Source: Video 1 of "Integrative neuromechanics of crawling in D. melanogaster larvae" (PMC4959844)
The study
The authors build a mathematical model of straight-line crawling in Drosophila larvae that couples nerve cord circuits, muscle force, a soft segmented body, sensory feedback from the body and friction with the substrate. They compare the simulations with published observations of real larvae.

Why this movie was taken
It shows the real behaviour that the model is meant to describe. One Drosophila larva is filmed by GFP imaging (green on black) during forward crawling, to show movements of body segments and gut. The larval body has three thoracic segments (T1-T3) and eight abdominal segments (A1-A8), plus a head and a tail. There is a single panel with no labels, clock or scale bar. Genotype, the tissues carrying GFP, larval stage, frame interval and scale are not stated; no experimental perturbation is mentioned.

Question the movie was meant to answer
How do the body segments and the gut move during forward crawling, and how are their movements related in time?

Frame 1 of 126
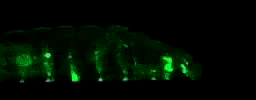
A Drosophila larva crawls with a segmented, fluid-filled body wall surrounding a gut that is anchored mainly toward the two ends. In other work, each forward stride begins when the tail contracts and moves forward; the gut and head advance nearly together with it, a movement called visceral pistoning. A wave of muscle contraction then travels from A8/A7 through the abdomen to the thorax, lifting, shortening and replanting each segment. Motor circuits in the nerve cord drive this sequence, and proprioceptors in the body wall speed it along. The movie tests how gut and segment movements are related in time.

Here the larva lies side-on along a flat ventral substrate, with only part of its body in view. The GFP pattern repeats along the trunk as dorsoventral bands ending in bright ventral spots, probably one set per segment; the labelled tissue is unstated, but these marks can serve as segment landmarks. The rounded, speckled structure deeper in the trunk may be gut, which its motion relative to the wall could test. The tapered end facing open space is probably the head, though travel must confirm this. The ventral spots along the trunk are almost evenly spaced, so no segment there is strongly shortened. Those just behind the head sit at about half that spacing: thoracic segments may simply be short, or a previous wave may be ending there.

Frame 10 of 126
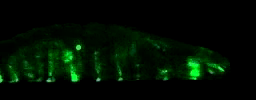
The larva is now in the pistoning phase of a stride: its internal organs slide forward inside a trunk wall whose ventral side is still planted. A small, round, bright body just ahead of the speckled structure advances by slightly more than one segment length and passes over the next ventral landmark, while the mid-trunk ventral spots barely move. This supports reading the interior structures as gut, or as tissue carried with it.

At the same time the previous contraction wave is still finishing in front: the last thoracic landmarks are carried forward, the foremost by about a segment, and plant early in the interval. The internal body moves from the outset while the head tip is stationary. The head extends only as these thoracic segments plant, which confirms the direction of travel and lengthens the front end. Pressure in the body fluid and push from the gut could both drive this extension; the movie cannot separate them.

Later, the rear segments come into view with their ventral spots crowded together, and the rearmost landmark visible at the start closes on its planted neighbour. The next contraction wave is therefore arriving from behind, after the viscera in this region have already moved. Tail contraction, out of view, probably launched them.

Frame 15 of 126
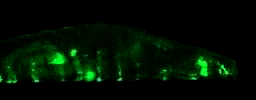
The larva has passed from pistoning into the peristaltic wave. The head and the bright structure just behind it finish their forward extension first, within the opening couple of frames, and then hold nearly still, while the contraction travels on through the mid-trunk. Behind the wave, the crowded rear landmarks spread out and settle at near-regular spacing, so these segments have probably relaxed, lengthened and replanted. The brightest mid-trunk ventral landmark then lifts slightly and swings forward, closing most of the gap to its still-planted neighbour: that segment is now strongly shortened. Landmarks farther forward have not moved, so shortening is confined to about one or two segments.

The round internal body creeps forward, pauses, then slips back by about a third of a segment and deforms as the wave reaches it. The contracting wall is probably squeezing gut and fluid rearward into the lengthening segments. The neighbouring wedge-shaped mass also appears to retreat, but its brightening may be rotation or a focus change, making it a weaker marker.

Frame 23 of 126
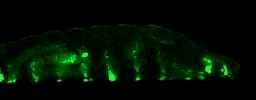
The contraction wave runs through the front half of the trunk toward the thorax. As it reaches each segment, that segment is unloaded, carried forward and replanted. The bright mid-trunk landmark makes most of its advance quickly at first, then settles near the substrate with only a slight backward adjustment. The crowding has moved ahead of it: landmarks behind return to near-even spacing while the frontmost trunk landmarks close together. The dorsal hump shifts forward too, consistent with local shortening and displaced body fluid.

While this wave finishes, the internal organs start moving again. The round body and wedge-shaped mass hold at first, then advance by about half a segment or less past rear landmarks that remain planted. The head tip begins extending slightly later, and a bright structure appears at the rear edge of the view. This is probably the next pistoning phase, overlapping the end of the previous wave; the tail contraction that would confirm it remains out of view. The wedge's spreading and dimming may partly reflect rotation or focus.

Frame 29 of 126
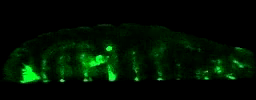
The larva starts a new stride, and the tail contraction that earlier notes could only infer now comes into view. The rounded rear end and its large, bright ventral mass surge forward by about one segment, closing on rear landmarks that move little at first and then begin to shift. The round body and wedge-shaped mass move with the tail, also advancing by about one segment, while the mid-trunk landmarks stay planted. This is direct evidence for visceral pistoning. Tail shortening probably pushes or pulls the gut forward before the local wall contracts, although the identity of the labelled mass is unknown.

At the front, the last thoracic landmarks are carried forward and settle early in the interval, ending the previous wave. The head structures hold until then, and only afterward does the head extend clearly. In this stride, gut and tail therefore lead and the head lags, perhaps because the thorax must replant or the mouthparts release first. The rear shortening has begun to spread forward as the next peristaltic wave.

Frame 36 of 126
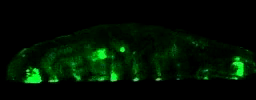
The larva carries the same stride forward on two fronts: a contraction wave climbs the rear trunk while the internal organs and head still slide ahead. The tail finishes advancing first and holds. The next three landmarks then close in turn on the one ahead. The first two visibly lift as they swing forward, and the first resettles slightly farther back as its segment probably relengthens. The wave is now reaching the bright mid-trunk landmark, which has just begun to move.

The round body continues about half a segment past planted wall, and a bright internal structure behind the head advances nearly a segment over thoracic landmarks that barely shift. Both slow together, suggesting mechanical coupling. Because they keep moving after the tail stops, tail contraction alone probably does not complete the pistoning; rear-segment squeezing of body fluid may contribute. The head extends out of view.

The wedge-shaped mass advances, then slips back slightly as the wave arrives beneath it, as in the previous stride. The anterior structure's brightening may reflect rotation or focus.

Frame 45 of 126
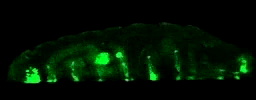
The contraction wave crosses the mid-trunk and reaches the anterior segments. The bright mid-trunk landmark starts slowly, is carried forward at a nearly steady pace by about one and a half segment lengths, then settles slightly backward as its segment relaxes. Landmarks behind it return to near-even spacing, while crowding and the dorsal hump move ahead. By the end, thoracic landmarks that had stayed planted are also advancing.

As the wave passes, the round body slips back by nearly half a segment and sinks ventrally; the wedge-shaped mass, which began slipping first, retreats less. This second recoil supports the squeeze idea: contraction probably displaces gut and fluid rearward into the relaxing segments.

Both then begin forward again, together, while the tail is still planted and before the rear margin moves. That motion is therefore not yet the tail-driven pistoning seen last stride; it may be elastic or pressure recovery, or pull from the advancing front. The anterior structure finishes its extension early, holds, then creeps forward as the wave nears.

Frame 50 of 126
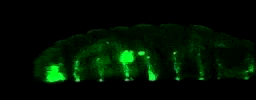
The larva launches its next stride from the tail while the previous wave is still finishing in the thorax. Thoracic landmarks continue forward by nearly a segment and close toward the head structures, and the segment behind them settles slightly back and replants.

At the other end, the rounded rear margin pulls in first, while the tail's bright ventral mass stays planted for about three more frames. That mass then releases and accelerates, advancing almost a segment; it carries the rearmost landmark with it and runs into it, so the terminal segments are now strongly shortened.

The two bright internal bodies slide steadily forward by about a segment over planted mid-trunk landmarks, covering nearly half that distance before the ventral tail mass moves. Dorsal wall above them also drifts forward, but only about a third as far, so the gut slides past both sides of the trunk. The early gut motion seen before the rear margin moved runs continuously into this phase. Retraction of the rear end therefore probably adds to a movement already under way rather than starting it, with pressure recovery or pull from the front as possible triggers.

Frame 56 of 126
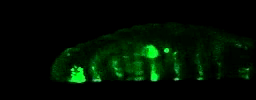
The larva completes the tail-driven pistoning and hands the contraction on as a peristaltic wave. The tail's ventral mass and rounded rear end advance together by nearly a segment, fast at first, then stop and hold. Crowding then passes forward through the next three landmarks in turn. The first two visibly lift as they swing, and the first is planted again while the second is still raised. The bright mid-trunk landmark has just begun to move, and landmarks ahead of it remain planted.

The former wedge-shaped mass, now compact and from here the round body, travels about a segment past this planted wall with the small bright body ahead of it. They move mostly while the tail is moving, and slow with it. That ties the main visceral thrust to the tail. Once the tail has stopped, the smaller body still gains about a quarter segment and the round body less, while rising dorsally. The approaching wave is probably squeezing tissue and fluid ahead of it. The rearward slip seen in earlier strides has not yet appeared.

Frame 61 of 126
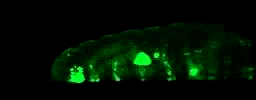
The peristaltic wave crosses the mid-trunk, and the internal organs recoil as it passes, so the rearward slip missing from the last note now occurs. The bright mid-trunk landmark starts slowly, then swings forward steadily by about one and two-thirds segment lengths. It stays raised and moves past the place where its forward neighbour had been planted; that neighbour is itself now moving, so at least two segments are shortened together. Behind it, the next landmarks come down and spread apart as their segments probably relax and relengthen.

The round body slips back first, by more than a third of a segment, sinking and flattening ventrally. Its smaller neighbour follows about a frame later by nearly half a segment, briefly stretching, then rounding up again. Both stop while the wave runs on, and the tail stays planted throughout. This order runs the same way as the wave and ties recoil to local wave passage rather than tail movement. Contracting wall probably displaces gut and fluid into the relaxing segments, though elastic recoil of a stretched gut would look similar.

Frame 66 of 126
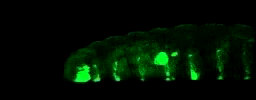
The larva finishes one peristaltic wave toward the front while its tail starts the next stride. The raised mid-trunk landmark comes down first and settles slightly back. The next two landmarks forward then plant in turn at near-regular spacing, so their segments have probably relaxed and relengthened.

Both internal bodies barely move at first, then advance with increasing speed by about two-thirds to three-quarters of a segment past planted ventral wall. They creep forward as the dorsal rear wall begins to shift, before the rounded rear margin clearly pulls in. The tail's ventral mass releases last and has advanced only slightly, closing on the rearmost landmark. Dorsal and terminal retraction before ventral release repeats the previous stride. It suggests that the tail's retraction drives most of the visceral thrust before its ventral anchor lets go, although pressure recovery could explain the slow start.

The round body briefly elongates and shows a cleft, then rounds up, perhaps from folding or rotation as it slides.

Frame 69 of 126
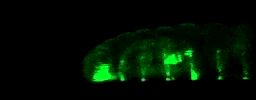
The larva releases its ventral tail anchor and pulls the tail in, passing the contraction to the terminal segments. The tail's ventral mass speeds up through the interval and gains about four-fifths of a segment. The rearmost landmark hesitates, then is swept along at nearly the same pace. The next landmark starts last, and the third remains planted, so ventral shortening is still confined to the rear.

The dorsal wall above that planted third landmark has already shifted forward, extending the earlier sign that dorsal retraction leads ventral release.

Both internal bodies slide on by roughly half a segment past stationary mid-trunk wall, less than the tail, which therefore closes on them. The gut had a head start, and the tissue between is probably slack or compressible rather than a rigid rod. The round body's stretched, comb-edged shape looks like an interlacing effect of fast motion, so the deformation and cleft noted previously may not be real.

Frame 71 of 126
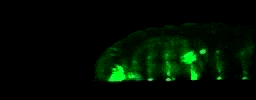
The larva's tail and gut now travel forward as a coupled unit while contraction spreads into the next rear segment. The tail's ventral mass and both internal bodies advance a little over half a segment past planted mid-trunk wall. The gap from tail to the smaller body hardly changes, so the tail no longer closes on the gut as it did last interval. Slack between them has probably been taken up, allowing push from the tail to reach the gut more directly, though shared fluid pressure could also match their speeds.

The two rearmost landmarks, now crowded together, keep pace with the tail and nearly halve their distance to the next one. That next landmark starts slowly, then speeds up toward its still-planted neighbour, so the wave is recruiting segments in turn and two terminal segments are shortened together. The rear margin moves less than the ventral mass, having started earlier, but the two slow together: the ventral side is catching up rather than still being left behind.

Both internal bodies look compact again, supporting the interlacing explanation.

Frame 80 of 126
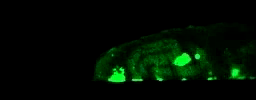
The larva stops its tail and sends the contraction wave through the mid-trunk, and the internal organs again recoil as the wave passes. The tail's ventral mass plants early and holds. The two crowded rear landmarks ahead of it separate, then they and the next one settle in turn at near-regular spacing, as their segments probably relax and relengthen.

The bright mid-trunk landmark barely moves until its rear neighbour closes in, then swings forward about one and a half segments, slightly raised. The next two landmarks are now being recruited ahead of it.

Both internal bodies first gain about a fifth of a segment after the tail stops, and the round body rises. It then slips back half a segment and sinks as the wave arrives beneath it; its smaller neighbour follows about a frame later, and both halt. This is the fourth recoil, and in each the rear body has slipped before the one ahead. With the tail stationary, this again favours local squeezing, although elastic recoil remains possible.

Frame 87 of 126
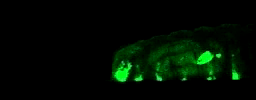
The larva begins another stride: the internal organs start forward before the tail visibly retracts. The bright mid-trunk landmark comes down and replants as the wave leaves for the front, out of view. Meanwhile both internal bodies advance about a quarter segment past planted wall, while the rear margin barely moves. This early drift is probably elastic or pressure recovery as the mid-trunk relaxes, or pull from the front; subtle tail contraction remains possible.

The rear margin then pulls in by about two-thirds of a segment, and the bodies move nearly in step with it, so most of the thrust still accompanies tail retraction. The ventral tail mass releases last: its upper part leans forward, its flat base rounds off and it gains only about a fifth of a segment. The next landmark has just begun to shift.

The round body's cleft recurs and evolves across successive frames, beginning while motion is slow, so real folding or rotation probably contributes and interlacing alone is not enough.

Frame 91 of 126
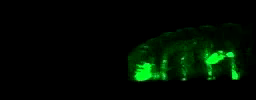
The larva releases its ventral tail anchor and begins passing the contraction forward from the tail. The tail's ventral mass gains more speed at each step and advances about four-fifths of a segment, now outrunning the rear margin that led it. The next landmark follows with a similar acceleration. The one ahead stays planted for roughly half the interval before it starts to slide. The gap between these two more than halves, so two terminal segments are again being shortened together. Farther forward, the ventral wall holds still, probably providing the grip against which the tail is pulled in.

Both internal bodies advance steadily by less than half a segment, then speed up as tail motion peaks. The tail still closes on them by about as much, repeating the previous stride's sequence: compliant tissue or slack between tail and gut is probably being taken up before the two move more directly together. The round body's late stretching may partly be motion blur.

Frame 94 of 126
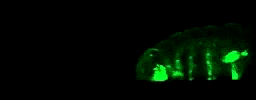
The larva has moved into the coupled phase of pistoning: tail and gut now travel forward together while the contraction passes to the next rear segments. The tail's ventral mass gains about two-thirds of a segment, fastest at first and clearly slowing by the end. Both internal bodies cover nearly the same distance past planted mid-trunk wall, so the tail has almost stopped closing on them. This repeats the previous stride and supports slack being taken up before tail thrust reaches the gut directly. The smaller body keeps its speed as the tail slows, perhaps through momentary squeeze from the contracting rear segments.

The two crowded rear landmarks merge ventrally, lift off the substrate and move forward steadily. The next landmark starts slowly and speeds up, while the one beyond it and the bright mid-trunk landmark stay planted, still providing grip. The rear margin advances only about half as far as the ventral mass because it set off earlier; the two come almost to rest within about a frame of each other.

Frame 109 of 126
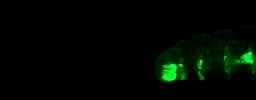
The larva completes one wave through the visible trunk and launches the next stride. While the tail stays planted, the rear landmarks swing forward in turn, some tilted and raised. The crowded rearmost two separate into distinct bands and settle about a segment apart. The bright mid-trunk landmark then lifts and leaves the view ahead.

As it lifts, the round body slips back about two-thirds of a segment, its signal briefly smeared and dim, probably from fast motion or focus change. Its smaller neighbour holds, then recoils a similar distance. The repeated order, with a stationary tail, fits local squeezing, although elastic recoil remains possible.

Both bodies then creep forward slightly before the tail visibly moves. The round body accelerates as the dorsal and terminal wall pulls in, gaining about a segment overall past planted trunk wall. The tail's ventral mass releases last, about three frames after the rear margin, advances about two-fifths of a segment and closes on the next landmark, which has begun to shift. Pistoning again starts before ventral release.

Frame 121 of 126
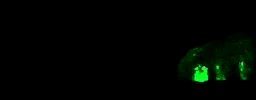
The larva completes its tail pull-in and sends the contraction wave forward out of view, leaving the rear segments replanted. The tail's ventral mass advances about one and a third segments, almost all in the first third of the interval, and then holds. The rear margin moves only about three-quarters as far because it started earlier, and it stops within about a frame of the ventral mass.

The two landmarks ahead of the tail crowd together while the tail is moving, and the next one barely moves until they close on it. They then separate and settle in turn: the rearmost is planted while the second is still tilted and raised, and the second comes upright later, at near-regular spacing. Their segments have probably relaxed and relengthened against the stationary tail.

The internal body slides forward with the tail before leaving view, so its recoil cannot be tested in this stride. The tail mass shows its lobed top again once it plants, as it did in earlier planted phases; fast motion had blurred the lobes, so this is not a new shape change. By the end, the visible tail is still and the next pull-in has not begun.

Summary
The larva crawls by alternating two coupled movements. First the tail pulls in, and the internal organs slide forward inside trunk wall that is still planted ventrally. Then a contraction wave travels from tail to head, shortening, carrying forward and replanting about one to three segments at a time, while planted segments probably provide grip. The frame interval is unknown, so times are frame numbers.

The movie shows parts of six strides, about 20 frames apart; each carries the tail about 1.7 planted segment lengths. The internal bodies slide forward over about frames 1–12, 18–35, 41–56, 61–74, 80–97 and from 103 until they leave view near 113. Each slide is followed by a wave, and new strides often begin before the previous wave has finished in front. The head is visible only early: it extends after the gut has started, and lags gut and tail in frames 23–29. The tail enters at about frame 24 and is planted for about 12–16 frames between pull-ins. The trunk then leaves the view ahead, and by frame 121 only the replanted rear remains.

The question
The movie answers partly, but clearly for the rear and mid-trunk. Segments move in sequence from tail to head, whereas the internal bodies, probably gut, move mostly with the tail and before the local wall. In each fully seen stride they slide about two segments over planted ventral landmarks, then recoil about a third to two-thirds of a segment as the mid-trunk wave passes, so their net advance matches the tail's. Dorsal wall drifts forward during the slide too, but only about a third as far as the gut in frames 41–50.

Head timing rests on the first two strides. Whole-body timing cannot be followed because head and tail are rarely in view together. Segment numbers, tissue identity and real speeds are unknown, and the movie cannot show the neural control or measure forces.

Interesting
1. The internal bodies slip backward as the wave passes, while the tail, where visible, stays planted (frames 12–17, 33–41, 56–60, 74–79, 98–102). The larger, rear body usually starts one to three frames before the smaller one ahead, the direction of the wave. Contracting wall may squeeze gut and fluid into relaxing segments; elastic recoil is the alternative. The slip is well supported, its cause is not. Tracking gut and wall markers while locally blocking contraction would help separate these.

2. The rear margin retracts about two to three frames before the ventral tail mass releases (frames 44–48, 64–66, 83–86, 105–108), yet both stop within about a frame of each other. Late ventral release may prevent backward slip or store tension. In other work, terminal cuticular processes briefly anchor the tail before A8 swings, and each ventral foot slides its rear part forward before detaching (PMC11265794); either could contribute here. The order is fairly certain, the function is a guess. Muscle calcium imaging combined with substrate force measurement could test it.

3. The internal bodies creep forward about one to three frames before the rear margin moves (frames 41–44, 61–64, 80–83, 102–105); later the tail closes on them, then both move together (frames 87–94; also 66–71). This suggests pressure or elastic recovery, then slack taken up in a compliant link. Confidence is moderate, because subtle tail contraction could be missed. Whole-body imaging with gut and tail markers, with tail muscles silenced, could test it.

